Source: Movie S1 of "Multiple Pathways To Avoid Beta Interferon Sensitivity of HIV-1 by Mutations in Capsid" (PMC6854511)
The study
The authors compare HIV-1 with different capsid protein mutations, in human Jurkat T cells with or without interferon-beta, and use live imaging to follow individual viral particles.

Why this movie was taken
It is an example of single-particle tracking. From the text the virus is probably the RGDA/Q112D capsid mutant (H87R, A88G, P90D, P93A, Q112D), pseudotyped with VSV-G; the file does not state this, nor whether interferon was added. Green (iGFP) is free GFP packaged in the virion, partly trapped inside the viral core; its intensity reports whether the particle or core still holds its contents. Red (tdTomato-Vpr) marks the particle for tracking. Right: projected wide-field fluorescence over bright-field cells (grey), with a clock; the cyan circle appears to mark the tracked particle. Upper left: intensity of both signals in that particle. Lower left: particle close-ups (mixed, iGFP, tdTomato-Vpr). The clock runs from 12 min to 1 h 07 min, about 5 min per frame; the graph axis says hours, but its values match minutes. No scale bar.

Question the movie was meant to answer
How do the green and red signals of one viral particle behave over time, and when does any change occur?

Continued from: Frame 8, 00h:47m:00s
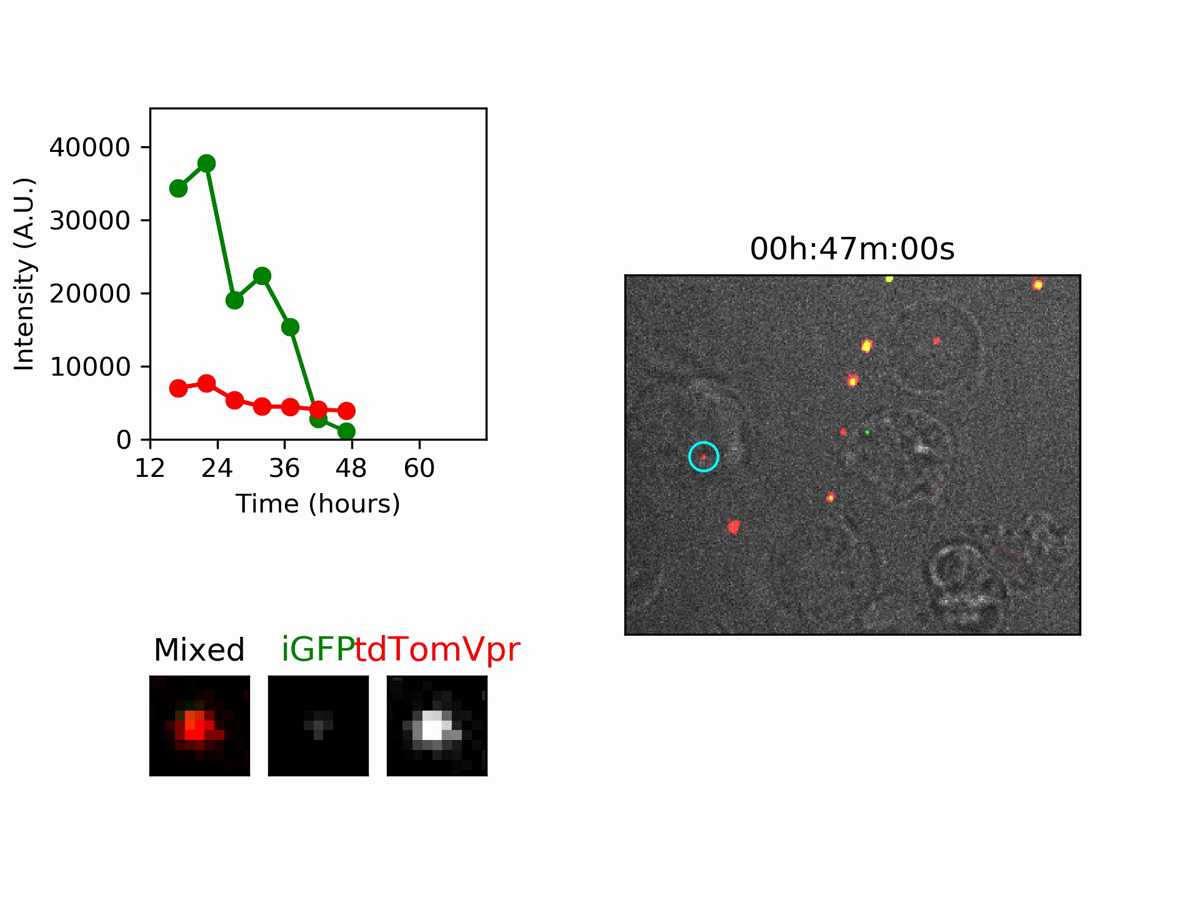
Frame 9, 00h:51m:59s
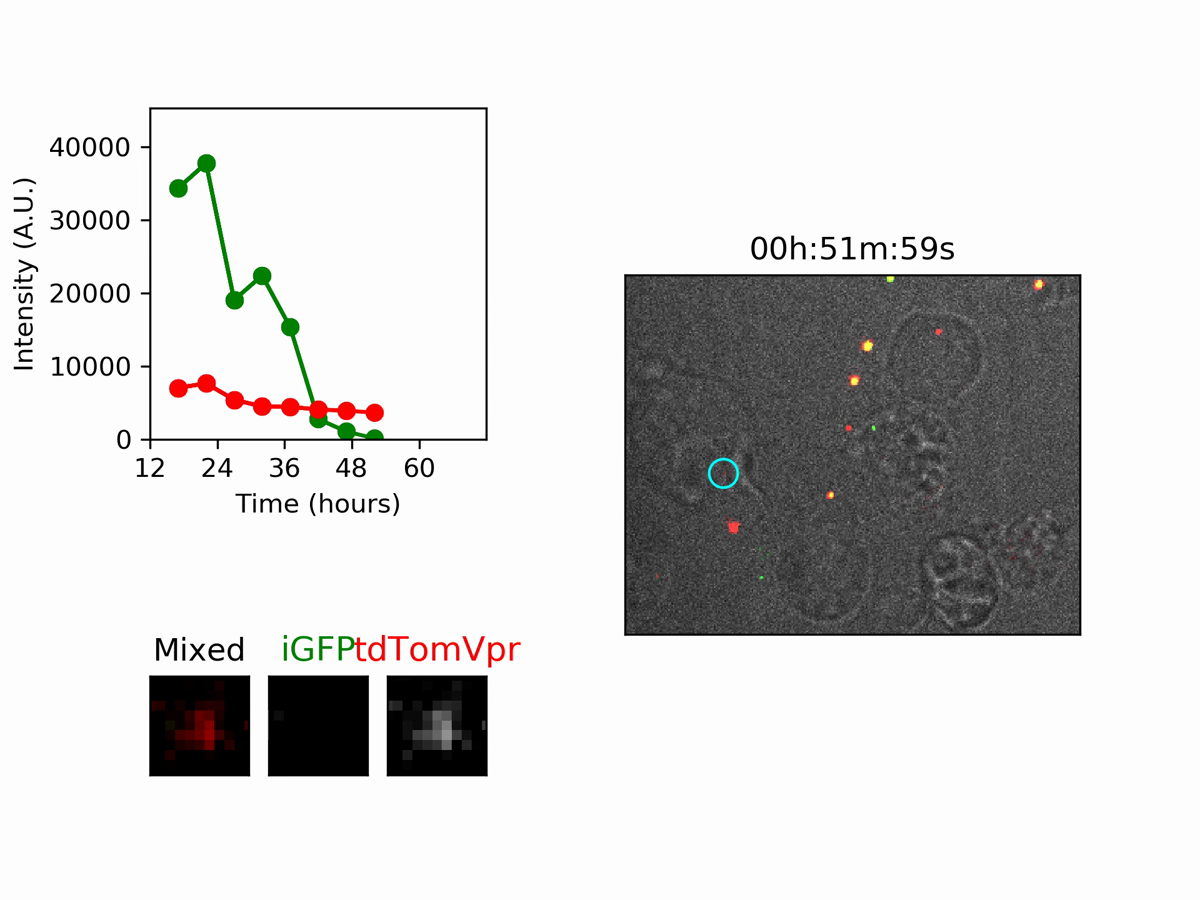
The tracked virion no longer holds detectable GFP: iGFP falls from about 1,100 to about 200, and its close-up is blank; in a companion movie a blank spot also reads about 200, so this is background. Since 42 min the residue has dwindled over two intervals, as expected if a damaged core leaks its last GFP, or if a core opens abruptly between samples and noise blurs the step. Acid alone is now a poorer explanation, because EGFP with a pKa of about 6 (PMC6032295) should keep a few percent of its brightness even near pH 4.5; destruction of an unfused virion in a lysosome is still possible.

The Vpr spot has lost about half its close-up brightness since 47 min and is more spread out, although its plotted value only slips to about 3,600. The plot therefore sits mostly on background, and Vpr is still fading. Defocus or motion may have contributed and could have hidden a very faint iGFP trace; continued Vpr shedding after fusion is another explanation.

The host cell has changed shape, and the particle now lies beside a bright fold or edge, with no clear outline to show how deep it is. Particles outside other cells keep both markers.

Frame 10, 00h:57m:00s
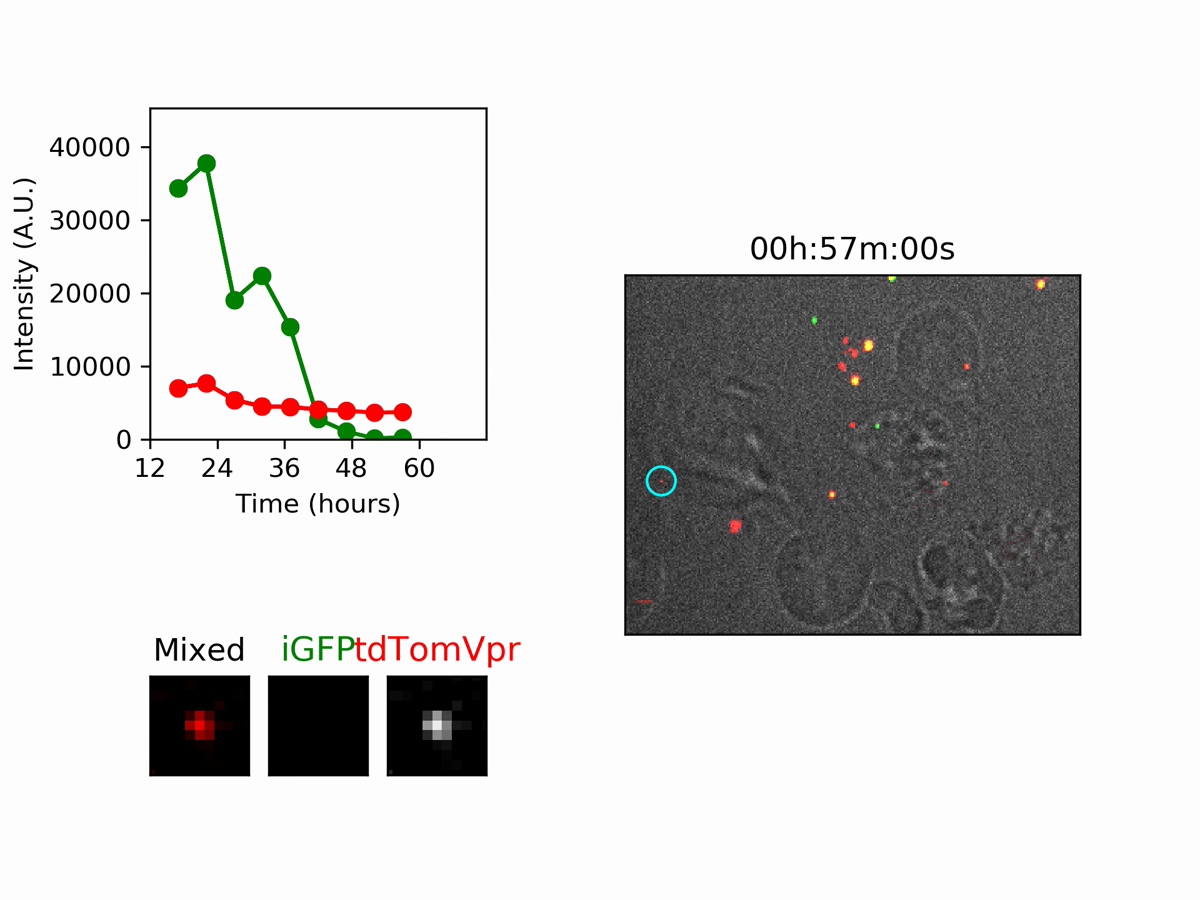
The tracked spot stays empty of GFP, with iGFP near the blank level of about 200, while a faint Vpr spot remains. The Vpr spot is compact and sharp again, which weakens my suggestion that defocus or motion was hiding residual iGFP. If this is the same particle, the simplest reading remains fusion followed by loss of core integrity by about 52 min. The lack of GFP recovery is against transient acid dimming.

The spot has shifted by more than half a cell diameter in five minutes, about twice its largest earlier step, and nothing is left where the particle lay at 52 min. Its host cell has become elongated and poorly outlined, so the cell may have carried it, but the jump could equally be a switch to another Vpr-only particle. The similar plotted Vpr value, about 3,700, does not support continuity, because it is mostly background and any faint spot would read much the same. Several Vpr-only spots have appeared beside the dual-marked particles outside another cell; these are probably drifting debris or GFP-poor particles.

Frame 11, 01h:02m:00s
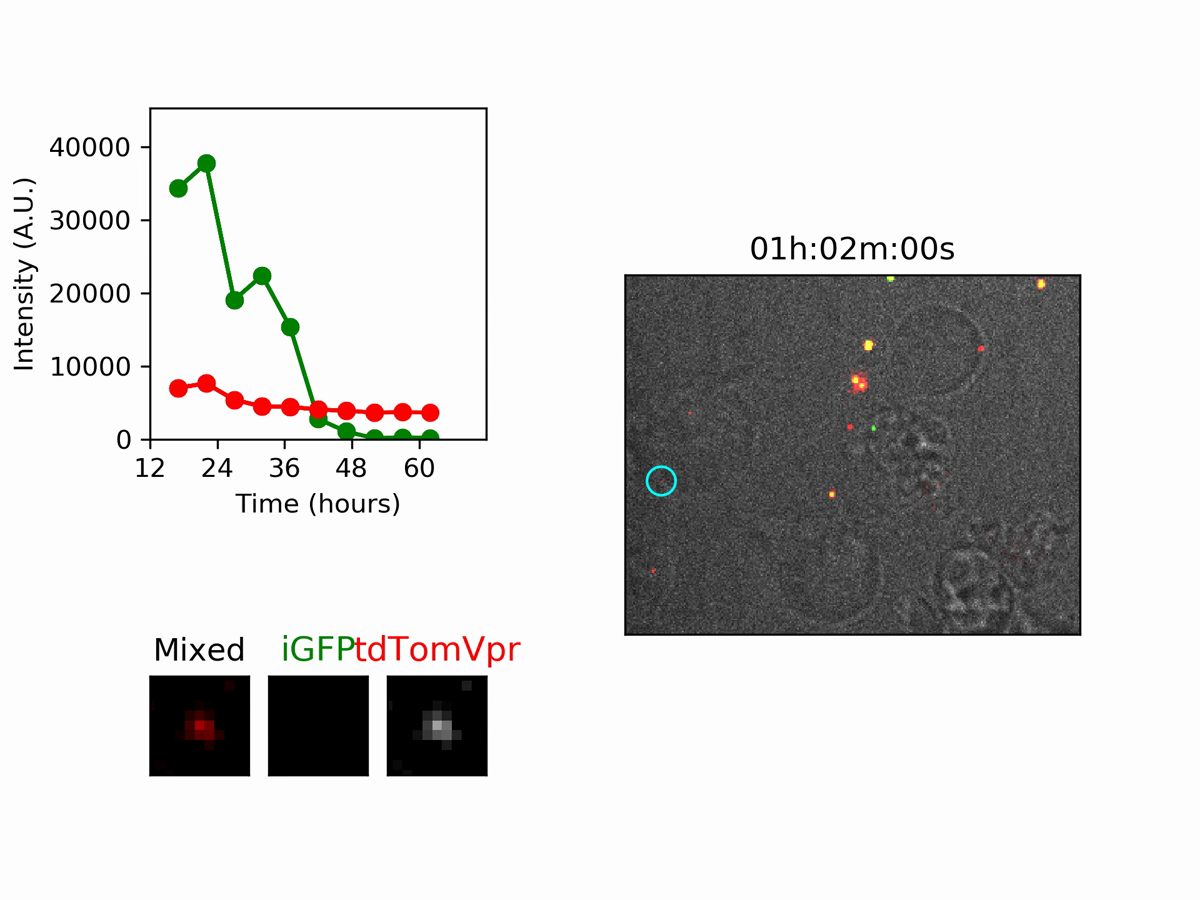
The tracked spot remains empty of GFP for a third sample, with iGFP near 200 and a blank close-up. No new release or recovery is visible. This fits a virion whose core has already lost its contents, leaving Vpr-marked material behind, provided it is still the same particle.

The Vpr spot is dimmer again, by about 30% in the close-up, although the plotted value stays near 3,600 because it is mostly background. Vpr therefore has not levelled off; shedding and some bleaching are both possible, since the Vpr of settled particles elsewhere has also declined modestly while their iGFP has not.

The spot has not moved since 57 min, although it moved in every earlier interval and the elongated cell beside it has become indistinguishable. Such stillness is what particles settled outside cells show, which adds to the doubt about the earlier jump, and another Vpr-only spot has appeared nearby. Other cell outlines have weakened, so a focus shift probably contributes, and the spot can no longer be placed inside a cell. Particles outside the other cells keep their iGFP, again arguing against general GFP bleaching.

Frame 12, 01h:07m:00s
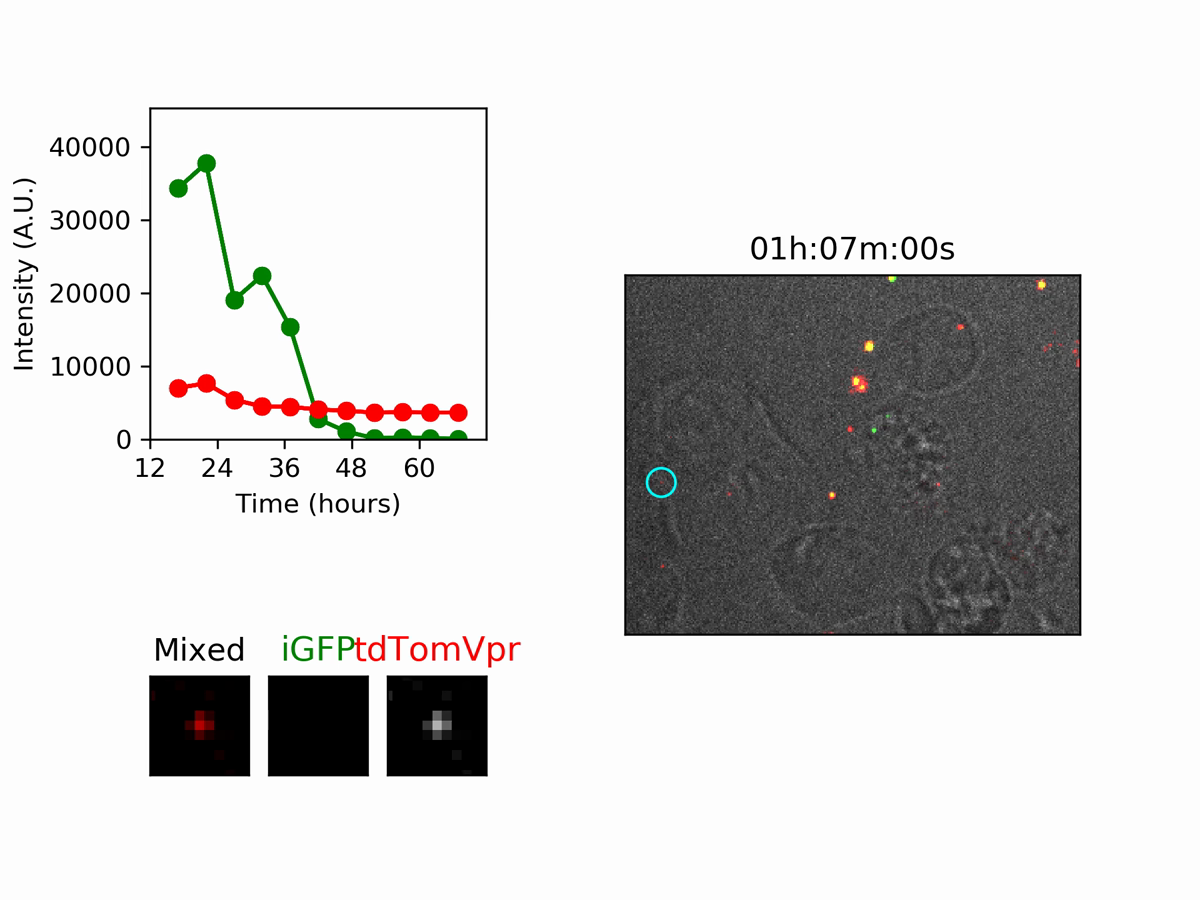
The tracked spot stays empty of GFP for a fourth sample, with iGFP near zero and a blank close-up. Its Vpr spot is compact but the faintest so far, even though the plotted value stays near 3,600; the close-up has lost about four-fifths of its brightness since 47 min, more than settled particles elsewhere. Nothing new is released. Over the movie, iGFP fell by about half at 22–27 min, collapsed at 37–42 min and lost its last trace by 52 min, while Vpr fell early and went on fading. Fusion followed by loss of core integrity remains the likeliest account, with fusion by 27 min and core opening at 37–52 min the reading that best matches the Vpr decline, but this assignment is not proved.

The spot has again stayed put, and a separate Vpr-only spot now lies close to where the particle was at 52 min, so a tracking switch cannot be excluded. A large cell outline has reappeared, with the tracked spot near its margin; whether this is the original host is unclear. Settled dual-marked particles outside cells still keep their GFP, so general bleaching is not the cause. The loss may not be unique to this particle, because the second cell still carries a Vpr spot without evident GFP. Loss of GFP alone does not show whether infection proceeds.

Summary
HIV-1 carries its genome in a capsid core inside a membrane envelope. In other work with this reporter, fusion releases most of the iGFP, and loss of core integrity releases the trapped remainder (PMC5977268). tdTomato-Vpr makes the particle traceable, but tagged Vpr itself leaves the core over minutes to an hour after fusion (PMC4625717). Here, a dual-marked virion lay at or within the outline of a Jurkat cell at 12 min and still held a large iGFP load at 17–22 min. Its iGFP halved by 27 min, stayed at 40–60% of its peak until 37 min, and collapsed from about 15,500 to 2,800 between 37 and 42 min. The residue faded to about 1,100 at 47 min and was undetectable from 52 to 67 min. Plotted Vpr fell from about 7,700 at 22 min to 4,500 at 32 min and then flattened near 3,600, but its spot kept fading, so the flat part is mostly background. Fusion followed by core opening is the likeliest account, but neither membrane nor capsid was labelled, and the host cell changed shape and sometimes could not be outlined.

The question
The movie answers the question clearly for iGFP up to 52 min and partly for Vpr and for the biological meaning. The particle's iGFP goes from about 38,000 at 22 min to background by 52 min. The 42-min frame best shows selective loss: iGFP has collapsed while the Vpr spot is almost unchanged from 37 min. The 52-min frame shows the last trace gone. The later frames show no recovery, but they count for less: the tracked spot jumped by more than half a cell diameter before 57 min, then lay still, and may be another particle. Fusion by 27 min with core opening at 37–52 min fits best, because Vpr begins to fall with the first iGFP drop; fusion at 37–42 min with rapid core opening is not excluded, given the five-minute sampling. Acid quenching alone is unlikely to take EGFP below 1% of its peak, although breakdown in a lysosome could.

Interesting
1. Vpr dims mainly between 22 and 32 min, overlapping the first iGFP drop, and its spot loses about four-fifths of its close-up brightness from 47 to 67 min. Vpr shed after fusion would explain both, but defocus, a departing neighbour, bleaching or a tracking switch could contribute. Confidence is low to moderate; background-corrected tracks with and without a fusion inhibitor would test it.

2. iGFP holds at roughly half its peak for about ten minutes before collapsing. In two companion movies of the same study the first drop leaves about 16–35% of the iGFP, which is lost later while Vpr can still be seen, so a two-step loss is not peculiar to this particle, though its core-trapped share would be large. The last 7% then dwindles over 42–52 min, as slow leakage or an abrupt opening blurred by noise. Confidence is low to moderate; imaging every few seconds with a capsid label and a pH-insensitive fluid marker would test it.

3. Dual-marked particles that settled outside cells keep their iGFP from about 42 to 67 min, whereas the spot on a second cell carries both markers until 27 min and shows little or no iGFP from 32 min. Loss probably requires uptake or fusion rather than spontaneous rupture. Confidence is low to moderate, because the second particle was not tracked and may have been replaced. Comparing many particles with and without blocked endosome acidification, plus a later alkaline pulse to reveal quenched GFP, would test it.

